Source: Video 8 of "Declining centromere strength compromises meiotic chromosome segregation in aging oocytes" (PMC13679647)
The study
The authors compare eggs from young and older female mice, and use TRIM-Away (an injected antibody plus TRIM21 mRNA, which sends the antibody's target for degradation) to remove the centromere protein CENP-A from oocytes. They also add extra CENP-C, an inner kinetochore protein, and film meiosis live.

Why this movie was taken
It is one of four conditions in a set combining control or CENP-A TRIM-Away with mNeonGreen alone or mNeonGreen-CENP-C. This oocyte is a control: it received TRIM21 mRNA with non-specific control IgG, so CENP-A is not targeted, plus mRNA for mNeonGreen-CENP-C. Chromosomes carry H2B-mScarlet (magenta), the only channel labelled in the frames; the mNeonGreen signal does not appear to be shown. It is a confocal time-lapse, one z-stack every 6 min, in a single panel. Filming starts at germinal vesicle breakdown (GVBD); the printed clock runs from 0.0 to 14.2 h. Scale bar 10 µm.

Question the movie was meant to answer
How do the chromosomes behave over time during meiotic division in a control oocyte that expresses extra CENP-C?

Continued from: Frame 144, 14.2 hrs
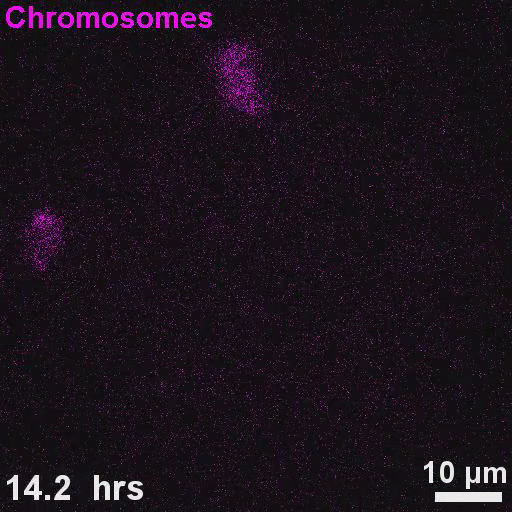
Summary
A mouse oocyte must segregate 20 bivalents on a spindle without centrioles, through kinetochores where CENP-C links CENP-A chromatin to microtubule-binding proteins. From diffuse chromatin at GVBD (0.0 h), this oocyte resolved separate bodies by 1.1 h and scattered them across about 43 µm by 1.9-2.1 h, probably as microtubules carried them outward. It gathered most into a band by 3.5 h, kept rearranging them through 5.0 h, and formed a near-plate at 5.5 h. Meanwhile the group moved from about 6 µm (4.6 h) to 26 µm (5.8 h) from the centre of an oocyte whose faint outline stayed still, so the spindle probably migrated toward the cortex. The group widened, probably through turning and early separation, and split by 5.9 h. The sets were about 28 µm apart at 6.0 h and 31 µm at 6.1 h, with the leading set already beyond the oocyte's outline as the polar body set. From 6.3 to 7.8 h their axis rotated, while the egg's set loosened, regrouped and moved back toward the cortex. That set stayed rounded until about 9.8 h, became oval by 10.0 h, and was a narrow band from about 10.7 h to 14.2 h without dividing, as expected of metaphase II arrest, probably maintained by Emi2.

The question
The chromosomes of this control oocyte scattered, congressed, separated once into two compact sets, and regrouped into a lasting second band. The frames at 5.5, 5.9-6.1, 7.0-7.8 and 10.7-14.2 h show this best. No lagging chromosome or bridge was visible, and no body left the second plate, so extra CENP-C with CENP-A untargeted did not visibly block meiosis. A matching oocyte with mNeonGreen alone went through the same stages, with homologues apart at 6.3 h rather than 5.9 h, although it gathered its scattered bivalents sooner (about 22 µm across by 2.8-3.1 h, against 36 µm here). The movie answers the general question clearly but accuracy only partly: faint, overlapping chromosomes cannot be counted, and spindle and attachments are unlabelled. One oocyte of each kind cannot show whether extra CENP-C changes timing or helps; that needs more cells.

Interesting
1. Anaphase I followed the first near-plate at 5.5 h within about 25 min. The overall time from GVBD matches the mNeonGreen-alone oocyte, so it gives no sign that extra CENP-C hastens anaphase. The short time between plate and split could mean that alignment was already adequate in depth while the plate was tilted, or that the checkpoint does not wait for full alignment. The timing is clear, the cause a guess. MAD2 and securin reporters in many oocytes would test it.

2. The axis joining the divided sets swung by roughly 80° between 6.0 and 7.8 h. The mNeonGreen-alone oocyte swung by about 100° after its own anaphase, and in a control oocyte of the same study with labelled microtubules the late spindle itself turned and bent. Rotation is therefore probably normal here and not a CENP-C effect. The outline did not move and the sets travelled opposite ways round it, which argues against simple rolling in the image plane, but rolling in depth remains possible. Tubulin and membrane labels with timed actin inhibition would separate these.

3. The egg's plate turned edge-on in two steps, near 10.0 and 10.7 h, while the polar body and outline stayed put. It then lay roughly along the oocyte's radius near the edge, so the metaphase II spindle probably lies parallel to the cortex, as in other mouse eggs [PMC8448345]. I am moderately confident; three-dimensional tubulin imaging would decide.

4. The polar body's H2B signal fell from about four fifths to half of the egg's between 9 and 14 h. Shared bleaching cannot do this. Polar body deterioration or a focus change could; a viability dye and full z-stacks would tell.

